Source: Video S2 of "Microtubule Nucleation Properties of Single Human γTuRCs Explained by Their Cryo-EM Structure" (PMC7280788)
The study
The authors purify the human γ-tubulin ring complex (γTuRC) from HeLa Kyoto cells expressing biotinylated, mBFP-tagged GCP2, fix it to glass, add tubulin, and watch individual microtubules form in real time by TIRF microscopy. They also study the structure of the complex by cryo-EM and crosslinking mass spectrometry.

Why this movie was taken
It is part of the basic description of microtubules formed on the γTuRC surface. No cells are present, only purified proteins. Magenta is CF640R-labelled pig brain tubulin (12.5 µM); green is mGFP-EB3 (200 nM), a protein used as a marker of growing microtubule ends. γTuRC was applied at 373 pM and is not shown in a colour of its own. The two side-by-side panels are two separate examples under the same conditions. Frames are 5 s apart, at 33°C; the clock (min:s) runs from 00:00 to 08:20, and zero is 2 min after the sample was placed at 33°C. Scale bar 5 µm.

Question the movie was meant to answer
How does each of the two ends of a microtubule formed on the γTuRC surface behave over time, and where along the microtubule does EB3 appear?

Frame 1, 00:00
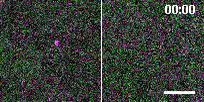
The system here is microtubule birth reduced to a few purified parts. γTuRC, held on the glass through its tagged GCP2, presents a ring of γ-tubulins on which αβ-tubulin dimers can assemble. From other work, the ring is expected to cap the minus end while the plus end grows outward by adding GTP-tubulin. EB3 prefers the young lattice just behind a growing end, before GTP hydrolysis and phosphate release are complete, so it should form a comet there and fade when growth stops. The experiment asks whether one end really stays fixed and inactive while the other grows and shrinks, and whether EB3 marks only the growing end.

Two minutes into warming, neither example contains a recognisable microtubule. In the first, tubulin is concentrated in one compact spot with no distinct EB3 signal; it may be a very short microtubule just starting on a γTuRC, but a tubulin aggregate stuck to the glass would look the same. In the second, neither tubulin nor EB3 stands out from the background of unassembled protein. γTuRC itself is unseen, so its position can only be inferred later, from where a filament stays anchored. The delay fits nucleation being a slow, chance event, probably because several dimers must assemble on the ring before growth becomes favourable.

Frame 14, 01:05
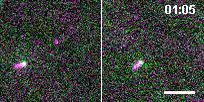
Both examples have now nucleated a microtubule, and each is growing from one end only. EB3 marks the birth sites almost at once: a spot appears at 00:05 in the second example, and in the first one is faint at 00:10 and clear by 00:15. In the first, EB3 stands out well before tubulin does, so EB3 is probably reporting a very short, entirely young lattice carrying still few labelled dimers. By 00:45 both are short rods about 1.4 µm long, and now each is roughly 2 µm long, so growth is on the order of 2 µm per minute. The trailing end stays at the birth site, as expected if γTuRC holds and caps the minus end, making the advancing end the plus end.

EB3 first covers the whole newborn filament. It then concentrates at the advancing tip while the lattice near the birth site becomes tubulin-dominated, consistent with GTP hydrolysis maturing the older part.

The original tubulin spot has neither elongated nor gained EB3, so it is more likely a stuck aggregate than a microtubule.

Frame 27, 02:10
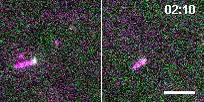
The two microtubules have now diverged: one plus end is still growing, while the other has stopped and slipped back. In the first example, the microtubule lengthens from about 2 to 3.7 µm, but not steadily. Its plus end nearly stalls at about 2.5 µm from 01:20 to 01:35, and EB3 on the tip is weaker at 01:30 and 01:35; both then recover. This fits EB3 reporting how much young lattice addition is supplying. The lattice behind stays mostly tubulin-only.

In the second, the whole microtubule drops out of view at 01:20 and is back at 01:25, later resuming at a greater length, so it was probably briefly out of focus or out of the TIRF field and not depolymerised. It reaches roughly 3.1 µm by 01:55. By 02:00 the EB3 cap has left the tip, and by 02:05 the filament is about 0.7 µm shorter, with little further change by 02:10, although EB3 still lines the remaining shaft. Probably addition slowed, hydrolysis caught up with the tip, and the protective cap was lost, allowing brief shrinkage. Whether this is a pause or a catastrophe cut short is unclear.

Neither microtubule visibly elongates or gains an EB3 comet at its birth-site end, which stays in place. This strengthens the case for a γTuRC-capped minus end, with length changes confined to the plus end.

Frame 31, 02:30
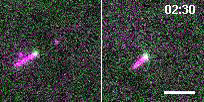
The second microtubule has recovered: its plus end rebuilds an EB3 cap by 02:15 and then regrows by roughly half a micron, to just over 3 µm by 02:30. EB3 returns before most of the length is regained, as expected if fresh GTP-tubulin first restores the young lattice that EB3 binds. The earlier setback therefore looks like a brief pause with slight shortening, or a catastrophe rescued almost at once; 5 s sampling cannot separate these.

The first microtubule keeps growing, from about 3.5 to 4 µm, with EB3 confined to its tip. Its whole shaft also swings about the birth-site end, tilting slightly one way by 02:15 and then well back the other way by 02:30. This pivoting, probably thermal, suggests that the minus end is tethered at one point, as a surface-held γTuRC would do, while the lattice stays free of the glass. Neither minus end visibly grows or gains EB3.

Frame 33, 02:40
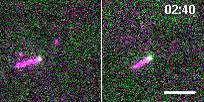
Both microtubules keep adding tubulin at their plus ends. The first lengthens from just over 4 to about 4.5 µm and the second from just over 3 to about 3.7 µm. The second has now outgrown its length before the setback, so its recovery is sustained growth. EB3 stays at or near both advancing tips. At 02:35 it looks weaker on the first tip and more spread along the distal part of the second, but both tips are compactly marked again by 02:40. Those differences are within frame-to-frame noise and imply no loss of the cap.

Both shafts also rotate the same way about their stationary birth-site ends, the first by more than 10°. The second microtubule therefore seems to be tethered at its minus end too, probably through γTuRC. As the first shaft swings, a nearby tubulin spot stays put and separates from it, so that spot is probably stuck to the glass and is not part of the lattice. Neither minus end visibly grows, shrinks or gains EB3.

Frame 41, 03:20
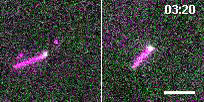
Both microtubules are in uninterrupted growth, with their plus ends adding tubulin as fast as the lattice behind them matures. Over 40 s the first lengthens from about 4.5 to 5.7 µm and the second from about 3.7 to 4.7 µm, or roughly 1.5 to 2 µm per minute, similar to the rate soon after birth. EB3 remains a short cap at each tip and does not spread as the filament lengthens. The stretches it occupied at 02:40 now carry mainly tubulin, so newly built lattice loses its EB3-binding state within 40 s, probably through GTP hydrolysis and phosphate release.

The second shaft swings by more than 10° between 03:00 and 03:05, then holds its new angle, while the first dips briefly and pivots back. Each still turns about its birth-site end, where neither growth nor EB3 appears. Passive thermal pivoting on a γTuRC tether would explain this, as growth continues through the swings.

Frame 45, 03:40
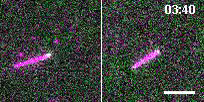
Both plus ends are still adding tubulin, with no measurable change of pace. Over 20 s the first microtubule lengthens from about 5.8 to 6.3 µm and the second from about 4.6 to 5.1 µm, or roughly 1.5 µm per minute, though so short an interval cannot fix the rate well. EB3 remains confined mainly to both advancing tips. On the second it is smaller and weaker at 03:40 than at 03:20 and shallower dips came earlier, but elongation continues, so this is not evidence that the cap is being lost.

The second shaft swings by several degrees either way by 03:30, then about 20° back by 03:40, while the first barely changes angle. This rapid reversal fits thermal motion about a flexible minus-end tether better than steady flow. The birth-site ends stay in place without visible growth or an EB3 comet, consistent with minus ends held and capped by γTuRC.

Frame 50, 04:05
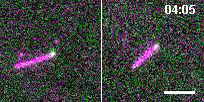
Both plus ends keep adding tubulin, but the second microtubule now appears to grow more slowly. Over 25 s the first lengthens from about 6.3 to 6.8 µm (roughly 1.3 µm per minute), while the second gains only about 0.3 to 0.4 µm, reaching about 5.5 µm. Its measured length fluctuates by nearly as much between frames, so this may not be a real slowdown.

The first tip carries EB3 throughout, a little weaker at 03:45 and 03:50. On the second, EB3 nearly fades at 03:45, returns by 03:50, weakens at 04:00 and is back at 04:05, without lasting shortening. The distal shaft is smeared at 03:45 and 04:00, as expected of a free tip moving during the exposure, but it is just as smeared at 04:05 when EB3 is bright. Tip motion therefore does not by itself explain the dim frames; brief thinning of the EB-binding cap or noise is as likely.

The second shaft pivots more than 10° between 04:00 and 04:05, while its birth-site end stays put. Neither minus end visibly elongates or gains an EB3 comet, still consistent with γTuRC capping.

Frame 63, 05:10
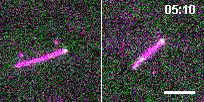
Both microtubules spend this minute in sustained plus-end growth. The first lengthens from about 6.8 to 8.8 µm (1.8 µm per minute), and the second from about 5.5 to 6.8 µm (about 1.2 µm per minute). The second's apparent slowdown before 04:05 has therefore not developed into a pause, though it still grows more slowly than the first. EB3 stays at both tips but dims on both around 05:00 to 05:05, without shortening, so the supply of young lattice is being renewed as older lattice matures.

On the second microtubule, EB3 is not confined to the tip. The oldest lattice, within about 2.3 µm of the birth site, carries more EB3 on average than the lattice beyond it, with a bright patch roughly a quarter of the way along at 05:00 and 05:10. The tubulin signal is not higher there. Most of that stretch was built before the setback around 02:00, so it may differ in structure or keep some GTP-like tubulin, but the movie cannot say which. The first microtubule shows no such enrichment, and no end is growing there.

The first shaft now turns by only a few degrees, while the second still swings by almost 10° between some frames. Greater drag on a longer filament cannot be the whole reason, because the second kept swinging at lengths where the first was already quiet; the first may be held more stiffly or touch the glass. Both birth-site ends stay put, with no visible growth or EB3 comet, as expected for γTuRC-capped minus ends.

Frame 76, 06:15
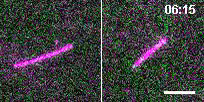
The second microtubule has switched from growth to shortening at its plus end. It lengthens from about 6.8 to 7.7 µm by 06:05 with EB3 bright on its tip, and peaks near 7.9 µm at 06:10 with EB3 already weaker. By 06:15 it is roughly 0.9 µm shorter and the EB3 cap has largely gone. This order fits hydrolysis overtaking addition at the tip and exposing unstable GDP-lattice. It is probably the start of a catastrophe, though its earlier setback recovered, so this one could too.

The first microtubule loses its EB3 gradually. From 05:15 its tip carries about half its earlier EB3 while growth slows to about 0.8 µm per minute, and from 05:55 the tip is mostly little brighter than the shaft. In reconstituted systems EB3 comet brightness rises with growth speed [PMC6398475], so fading with slowing is expected. Yet this end still extends from about 9.3 to 10 µm between 05:50 and 06:10, then stalls by 06:15. Its cap is therefore probably thin but not yet lost.

The inner stretch of the second shaft stays somewhat EB3-enriched. EB3 at its birth-site end at 06:15 is within the usual fluctuation. Neither birth-site end moves or elongates, consistent with γTuRC capping.

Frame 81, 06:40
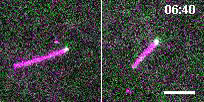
Both microtubules go through a brief catastrophe and are then rescued. Between 06:15 and 06:25 each plus end loses about 1.3 µm with little or no EB3 on its tip until the last frame, the first shrinking from 10 to roughly 8.7 µm and the second from 7.0 to 5.6 µm. That is roughly 8 µm per minute, several times faster than growth, as expected when exposed GDP-lattice peels apart. The second had already begun to shrink by 06:15, so it loses about 2.3 µm in all, while the first starts only after that. The first tip had little distinct EB3 from 05:55, so its EB3 cap was nearly gone some 20 s before shrinkage began.

EB3 returns as shortening stops, on the second tip at 06:25 and on the first by 06:30. Both then regrow by about 0.5 µm by 06:40, so GTP-tubulin is probably recapping mature lattice. What triggers rescue is not visible, and the similar timing may be chance. The second rescue lies well beyond the EB3-enriched stretch near its birth site, so that stretch did not cause it.

Neither birth-site end moves or gains an EB3 comet: γTuRC-capped minus ends stay inactive throughout.

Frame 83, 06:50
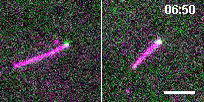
Both rescues are holding: the plus ends continue to add tubulin instead of falling back into catastrophe. Over 10 s each microtubule gains roughly 0.3 µm, the first reaching about 9.5 µm and the second about 6.3 µm. This is compatible with earlier growth rates, though too short an interval to measure one well.

EB3 stays on the first tip, so young lattice has been re-established there. It sits slightly to one side of the tubulin tip, probably from channel misalignment or tip motion between exposures rather than a separate structure. On the second, EB3 dims at 06:45 while length holds, then brightens at 06:50 as the tip advances; this is either a momentary thinning of the cap or noise, not another catastrophe.

Both shafts pivot only a few degrees about fixed birth-site ends. Neither minus end visibly elongates, shortens or gains an EB3 comet, so rescue and regrowth remain plus-end events, consistent with γTuRC capping.

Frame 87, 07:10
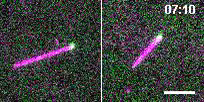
Both plus ends have settled back into steady growth, so each rescue has restored a working cap. Over 20 s the first microtubule gains about 0.7 µm, to about 10.2 µm, slightly beyond its length before the catastrophe. The second gains about 0.4 µm, to about 6.8 µm, still well short of its 7.9 µm maximum. EB3 stays on both tips and looks stronger on the first by 07:10, as expected if GTP-tubulin addition again outpaces hydrolysis there.

On the second microtubule, EB3 is again slightly enriched 1.5 to 2 µm from the birth site, where the 05:10 patch lay. It flickers between frames but persists on average at the same place on the lattice, which was not touched by the catastrophe. A lasting lattice feature that binds EB3 weakly is therefore likelier than noise, though its nature is unknown.

Both shafts still pivot by a few degrees about fixed birth-site ends, and neither minus end elongates or gains a lasting EB3 comet, so both still behave as γTuRC-capped ends.

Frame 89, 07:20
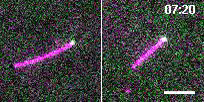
Both plus ends still carry their rebuilt EB3 caps. The second microtubule reaches about 7.3 µm, continuing to grow, while the first stays near 10.3 µm, where bending makes any gain over 10 s too small to measure. Along the second microtubule, EB3 fades away from the tip over about a micron, as expected if newly built lattice loses its EB-binding state progressively.

The first microtubule is no more bent than before at 07:15 but is gently curved by 07:20, its direction turning by almost 20° from base to tip. The tip swings one way while the part near the birth site does not follow and even tilts slightly back. A purely free pivot would rotate the whole shaft as a rod, so something probably resisted rotation near the base, perhaps a stiff tether or brief contact with the glass; local flow could also contribute. The second shaft stays nearly straight and pivots about 5°. Neither minus end visibly elongates or gains EB3.

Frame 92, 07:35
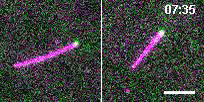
Both plus ends are still growing, with the caps rebuilt after the catastrophes intact. In 15 s each microtubule gains about 0.5 µm, the first reaching roughly 10.8 µm and the second roughly 7.7 µm, so the second is nearly back to its earlier 7.9 µm maximum. EB3 stays concentrated at both tips.

The first shaft remains bowed at 07:25, is almost straight by 07:30, and keeps only a slight curve at 07:35. This fits a stiff tubulin lattice springing back as a load eases, so any contact with the glass was probably brief. Microtubules this short normally bend little from thermal motion alone, which makes a passing constraint or local flow likelier. The second shaft stays straight and pivots back by almost 10° about its birth site.

Neither minus end moves, elongates or gains a lasting EB3 comet, consistent with γTuRC capping.

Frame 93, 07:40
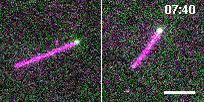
Little changes in these 5 s: both plus ends keep their EB3 caps, and any growth is too small to separate from measurement error. At earlier rates each microtubule would add only 0.1 to 0.2 µm, and the lengths, about 11 µm and 7.7 µm, are compatible with that. EB3 forms a compact spot on each tip, so young lattice is still present there and neither end shows signs of another catastrophe.

The first shaft has lost its remaining slight curve and is now nearly straight. This supports elastic recovery after a passing load, and shows that the earlier bend left no visible lasting deformation in the lattice. The second shaft pivots only a few degrees, within the range of its usual, probably thermal, motion about the tether.

Both birth-site ends stay in place within error, without elongation or an EB3 comet, as expected for minus ends capped by γTuRC.

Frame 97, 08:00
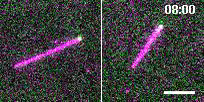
Both plus ends keep growing, and the second microtubule has now regrown everything it lost in its catastrophe. Over 20 s the first lengthens from about 11 to 11.7 µm and the second from about 7.9 to 8.3 µm, or roughly 2 and 1 µm per minute. The second passes its earlier 7.9 µm maximum by about 07:50, so the rescue has become lasting growth.

EB3 stays on both tips. On the second it weakens at 07:50 and 07:55 and is brighter again at 08:00 while the tip advances, so the EB-binding cap may be fluctuating without having been lost. A faint EB3 speck just ahead of that tip at 08:00 is probably noise or tip movement between exposures.

Both shafts pivot only a few degrees. Their birth-site ends stay fixed within error, with no growth or EB3 comet, so the elongation is still from the plus end, consistent with γTuRC capping.

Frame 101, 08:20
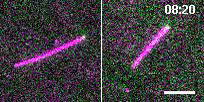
The movie ends with both plus ends still adding tubulin. Over 20 s the first microtubule lengthens from about 11.7 to 12.2 µm and the second from about 8.3 to 8.7 µm, roughly 1.3 to 1.5 µm per minute, so the second is now clearly past its pre-catastrophe maximum. On the second tip, EB3 stays bright, easing only slightly by 08:20. On the first it is about a quarter to a third weaker from 08:05, but with no shortening this does not show that another catastrophe is beginning.

The first shaft regains a slight bow, probably from another weak load or contact, while the second stays nearly straight and pivots several degrees about its birth site.

Neither birth-site end moves, grows or gains an EB3 comet. Across the whole record, then, growth, catastrophe and rescue occurred only at the free plus end, and sustained EB3 comets only at that end while it grew, apart from weaker EB3 along the shafts. This fits γTuRC anchoring and capping the minus end, though γTuRC itself was never seen.

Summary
ΓTuRC on the glass probably templates each microtubule and holds its minus end, while tubulin adds at the free plus end. EB3 binds the young lattice there and mostly leaves as it matures, probably through GTP hydrolysis and phosphate release. No microtubule is recognisable at 00:00. EB3 spots appear at 00:05 and about 00:15 and become rods by 00:45, with EB3 first covering them and then concentrating at the advancing tip. Growth runs mostly at 1.2 to 2 µm per minute. The second microtubule loses its EB3 cap and about 0.7 µm around 02:00, then recovers by 02:30. Between about 06:10 and 06:25 both microtubules undergo a brief catastrophe, shrinking at about 8 to 9 µm per minute with little tip EB3, by 1.3 and 2.3 µm. Both are rescued as EB3 returns by 06:30. They regrow to about 12.2 and 8.7 µm by 08:20, while their shafts pivot about fixed birth-site ends.

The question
One end stays at the birth site throughout, without measurable growth or shortening. The other grows, pauses or shortens, and regrows. EB3 concentrates on that dynamic end during growth (02:40, 07:20, 08:20) and is largely lost around shortening (02:00, 06:15 to 06:20). Weaker EB3 lies along both shafts, and on the second it is lastingly higher within about 2.3 µm of the birth site, without any growth there. No EB3 comet forms at either static end. For these two microtubules the movie answers the question clearly, to within about 0.1 to 0.2 µm. It only partly shows why: γTuRC is unseen, so capping is inferred, and polarity is deduced from behaviour. In the study's movie with mBFP-tagged γTuRC, microtubules do grow from, and stay attached to, labelled complexes, which supports the inference. Two examples cannot establish how general this is.

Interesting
First, the first tip fades to about half its EB3 by 05:15 as growth slows, has little from 05:55, yet extends about 0.6 µm more between 05:50 and 06:10, before shrinking after 06:15. Cap decay before catastrophe is known for other EB proteins [PMC4829430]. Growth with so little EB3 is less expected; confidence is moderate, since it is one noisy event. Faster imaging of many tips, aligned to catastrophe onset, would test it.

Second, both catastrophes are rescued within about 10 to 15 s, long before shrinkage reaches the birth site. EB3 or tubulin concentration may favour rescue. The EB3-rich inner lattice of the second microtubule ends close to where its 02:00 setback was rescued, at about 2.5 µm, so an unusual lattice may have helped there, but the 06:25 rescues lie elsewhere. The enrichment is well supported, its meaning a guess. Varying EB3 and tubulin separately, and mapping rescue sites against lattice EB3 and newly incorporated tubulin, would help.

Third, both shafts pivot about their birth-site ends, often by more than 10° in 5 s. The first becomes quiet, within a few degrees, from about 03:10, while the second keeps swinging at the same length, so drag alone does not explain it. A stiffer tether or contact with the glass could; in the mBFP movie one shaft seems to steady after meeting a second γTuRC spot. Tracking angle against length with γTuRC visible would test it.

